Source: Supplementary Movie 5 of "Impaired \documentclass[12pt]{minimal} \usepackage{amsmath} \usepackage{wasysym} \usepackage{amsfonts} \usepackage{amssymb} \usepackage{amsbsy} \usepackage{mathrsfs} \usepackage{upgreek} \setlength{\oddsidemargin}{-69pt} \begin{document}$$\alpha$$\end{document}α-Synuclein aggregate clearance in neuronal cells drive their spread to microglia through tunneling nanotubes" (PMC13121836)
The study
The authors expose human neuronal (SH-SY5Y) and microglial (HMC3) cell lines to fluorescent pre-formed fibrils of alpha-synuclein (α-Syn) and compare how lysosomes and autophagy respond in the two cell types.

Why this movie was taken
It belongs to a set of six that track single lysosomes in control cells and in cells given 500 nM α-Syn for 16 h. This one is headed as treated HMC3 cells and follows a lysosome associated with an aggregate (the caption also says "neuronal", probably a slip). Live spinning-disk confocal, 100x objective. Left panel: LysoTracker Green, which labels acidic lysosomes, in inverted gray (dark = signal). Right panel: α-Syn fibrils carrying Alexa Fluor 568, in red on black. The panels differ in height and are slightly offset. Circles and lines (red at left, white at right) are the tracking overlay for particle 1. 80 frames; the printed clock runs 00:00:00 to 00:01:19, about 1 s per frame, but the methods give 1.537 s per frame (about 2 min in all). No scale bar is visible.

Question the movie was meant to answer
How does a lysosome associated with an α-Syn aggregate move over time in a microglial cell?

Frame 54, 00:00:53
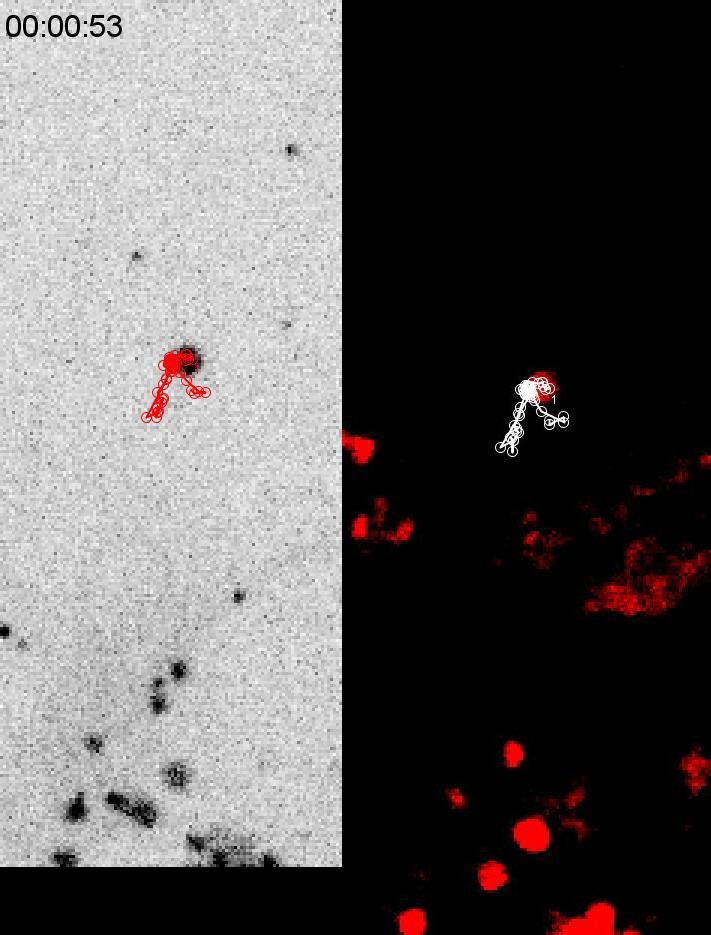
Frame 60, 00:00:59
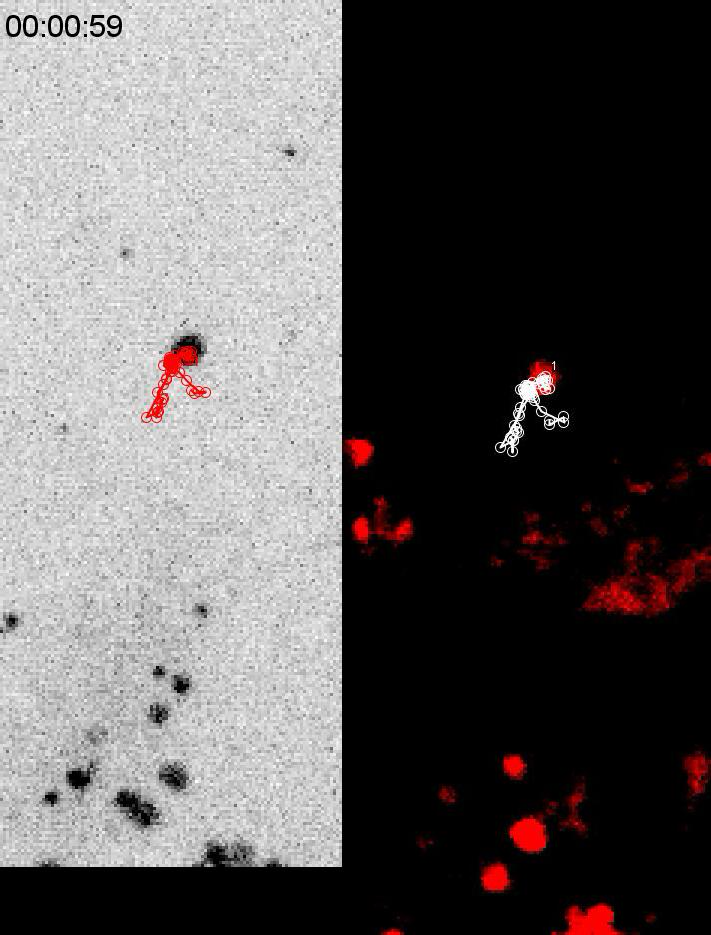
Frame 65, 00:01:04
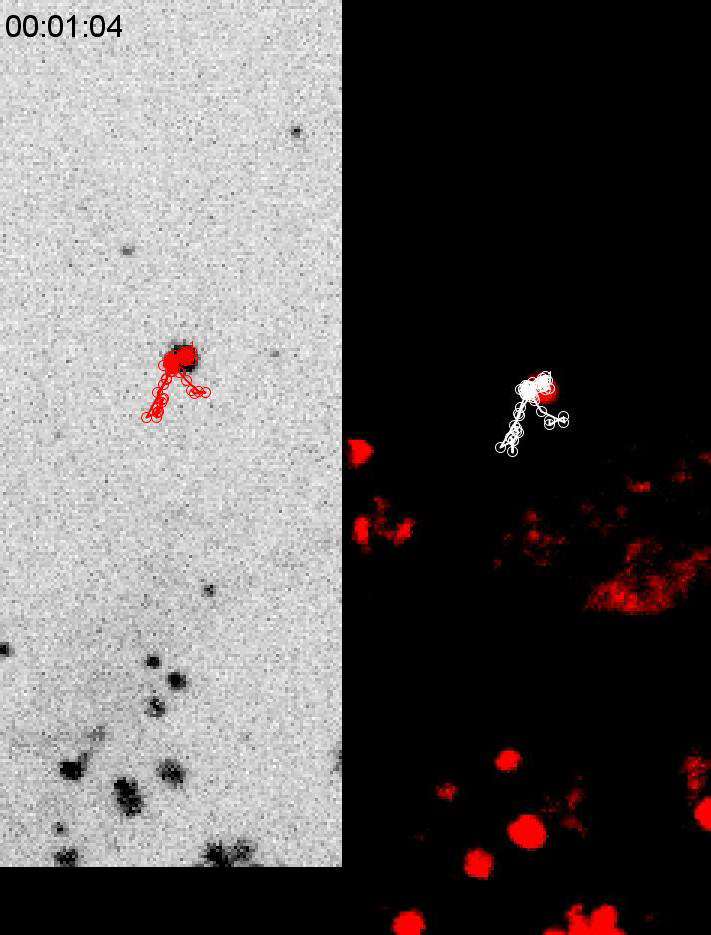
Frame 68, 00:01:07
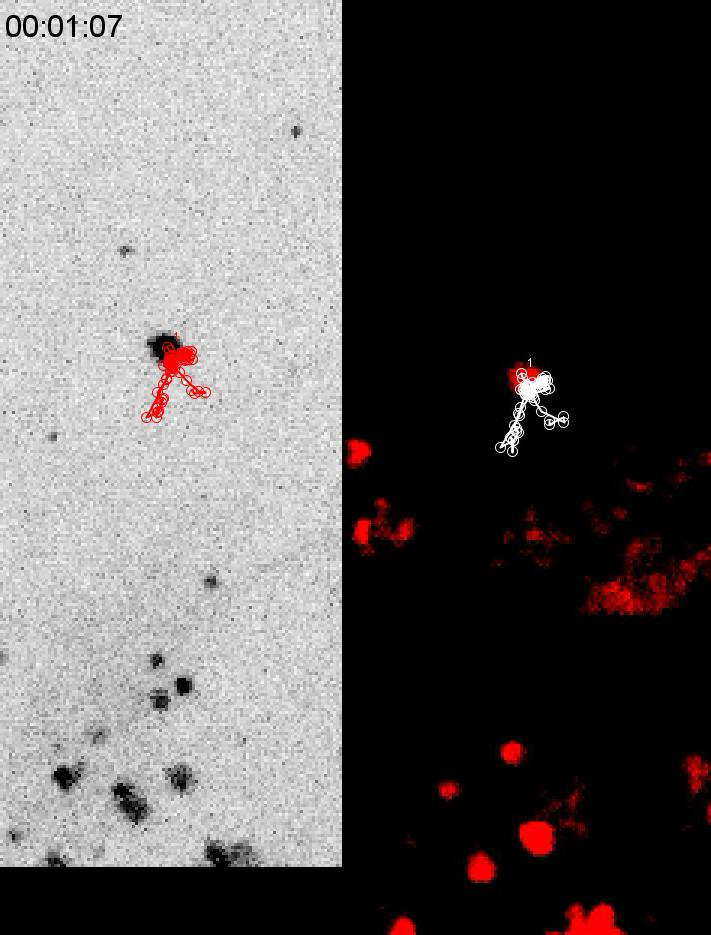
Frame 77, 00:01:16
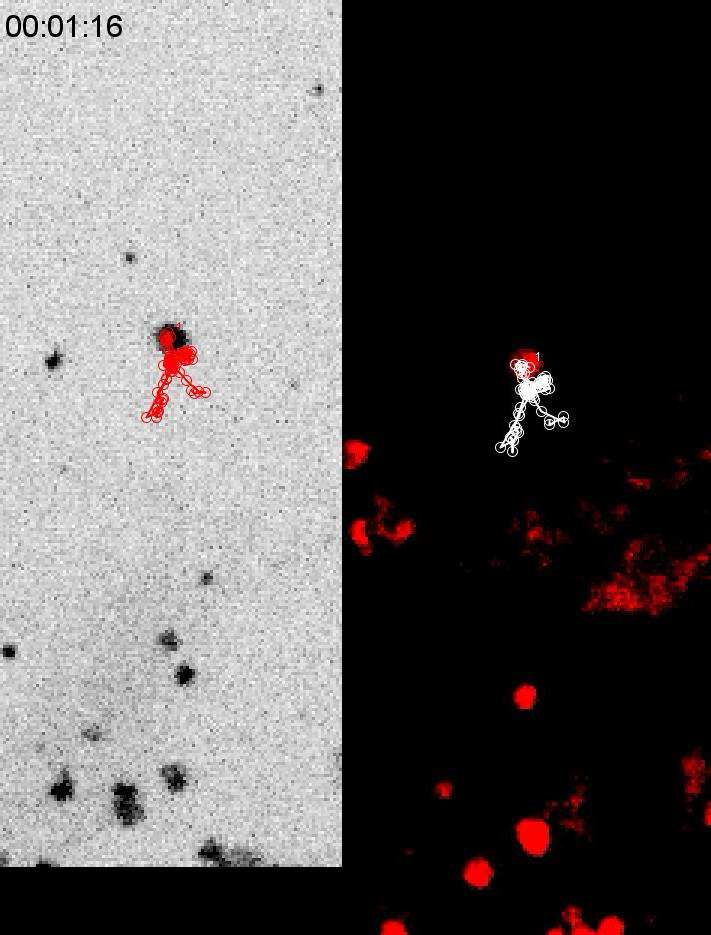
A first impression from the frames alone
One α-Syn-bearing body loses LysoTracker while its α-Syn signal stays or becomes clearer. Seen: the body is dark and compact with LysoTracker at frame 48, greyer by frames 50-55, and faint from about frame 57 to the end. Its α-Syn deposit is dim at frame 48, clearer around frames 55-57, weak near frame 60, then compact and clear again at frames 66-80. Once the panel magnification is corrected, the deposit still matches the faint acidic body. Note 13 called this defocus because both signals faded at frame 60, but α-Syn later returns and LysoTracker does not, so simple defocus explains it less well. Neighbouring lysosomes keep their label, so general bleaching is unlikely. Inference: this could be one fibril-loaded lysosome losing acidity in under a minute, as expected if fibrils permeabilise the membrane or the proton pump stalls. Other explanations are a change of identity during the creep, dye quenching by Alexa 568, or different focal planes in the two channels.

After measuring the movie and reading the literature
One fibril-loaded vesicle partly loses its acid dye
In one microglial cell, one small vesicle carrying Parkinson's-type fibrils lost about half of its acid-dye signal in about 17 seconds while still carrying fibril signal; the dye partly came back, and whether the vesicle lost acidity or moved in depth cannot be told from this movie.

What caused the dimming is untested. Depth, pH and membrane state cannot be separated without the z-stack, a pH-ratio probe or a damage marker.

LysoTracker stays in lysosomes only while they are acidic. If a fibril-laden lysosome lost its dye but kept its fibrils, it might be leaking. The first reader proposed one such event in a treated HMC3 cell.

The fading is real in this one body. It appears between frames 46 and 47, dark with LysoTracker, with a dim alpha-Syn deposit on it once the panels are scaled. LysoTracker falls from about 41k to 19k, mostly over frames 49-60, about 17 s of real time. Neighbours hold their label, so bleaching is not the cause. At equal alpha-Syn brightness LysoTracker is two- to three-fold lower than at the start.

Two parts of the description need correcting. The dye partly returns, to 55% of its starting peak by frames 75-80. The alpha-Syn signal is not steady; it is highest at frame 56 and lowest near 60.

The event is rare and not tied to fibrils. It occurs in 1 of 9 eligible alpha-Syn-bearing tracks in the movies opened, and in 2 of 52 without alpha-Syn, one of them in untreated HMC3 cells. Those two are in crowds and could be identity switches.

I slightly favour depth (about 40%) over partial loss of acidity (about 32%). A body passing first the green and then the red focus would be brightest in green, then in red, then dim in both, and would partly return, as seen; the steps coincide with small jumps. Several measurements go against this. Focus shared by both channels is excluded by the matched-brightness test, so an unmeasured channel offset is needed. In the 8 other alpha-Syn-bearing tracks green and red covary, in this one they do not at zero lag. Its half-width is unchanged. Against acidity loss are its partial, stepwise course, its quick partial return, the control case, and the paper's own HMC3 data: unchanged LysoSensor and galectin-3 on 0.78% of lysosomes.

The paper uses the movie only for motility (Fig. S2). LysoTracker loss within a minute after LLOMe (PMC7224388) and live fibril-induced rupture seen with galectin-3 (PMC5550496) are published. What would be new is one live, reversible dye loss in a fibril-bearing lysosome of a microglial line. A neighbouring section showing restored LysoTracker would refute it.

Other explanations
1. Partial, reversible loss of acidity or a membrane leak, about 32%. For: green/red ratio falls in one followed body, neighbours stable, no matching change in the other four alpha-Syn+ tracks of this movie; LysoTracker can vanish within a minute after LLOMe. Against: partial and stepwise; 1 of 9 alpha-Syn+ tracks; a control lysosome passes the same test; galectin-3 index only 0.78% and LysoSensor unchanged in HMC3. The partial return within about 30 s is much faster than the hours-long recovery after LLOMe.
2. Fusion, content exchange or dye dilution, about 13%. For: green and red are wider at frame 55 and red peaks at 56. Against: the red gain does not persist and no partner is seen joining.
3. Two organelles briefly together, about 10%. For: a small dark vesicle crosses this spot at frames 38-44. Against: none is seen leaving at frames 49-50.
4. Quenching by Alexa 568, under 5%: a large alpha-Syn+ body keeps its green, and green stays low when red falls at frame 60.
5. General bleaching, under 2%.

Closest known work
PMC7224388 (opened), nearest for the readout: live LysoTracker loss within a minute of LLOMe, acidity restored over hours. Differs: chemical damage, many lysosomes.
PMC5550496 (opened), nearest for the cause: live LAMP1/galectin-3 imaging of rupture by alpha-Syn seeds, inclusions as little as 2 min after galectin-3. Differs: H4 cells, no LysoTracker passage found.
PMC3636263 (opened): alpha-Syn aggregates rupture lysosomes; chGal3 and alpha-Syn move together in live SH-SY5Y cells. No LysoTracker passage found.
PMC13121836 (source, opened): population acidity and damage; no live single-lysosome dye loss found.
PMC10459729 (seen only in search): real-time LMP imaging with acridine orange.
Left as new, only if real: one live, partial, quickly reversing dye loss in a fibril-bearing lysosome of a microglial line.

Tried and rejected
First green track jumped to the dark neighbour from frame 64; redone with a smaller search radius. One-frame lag of red behind green: smallest offset for this body, but other alpha-Syn+ tracks disagree, so not claimed. First loss count included tracks that jumped to noise; recounted with a floor, then split by alpha-Syn and by recovery. An earlier draft cited several Movie 2 losses; 6 of 29 alpha-Syn-negative tracks dip below 0.65 but only 1 stays down. Ratio changes of 12- and 37-fold in two other-movie tracks are not counted as losses, because their red falls to the display floor. Shared-focus defocus and bleaching rejected. Not possible here: raw data, z-stack, pH probe.

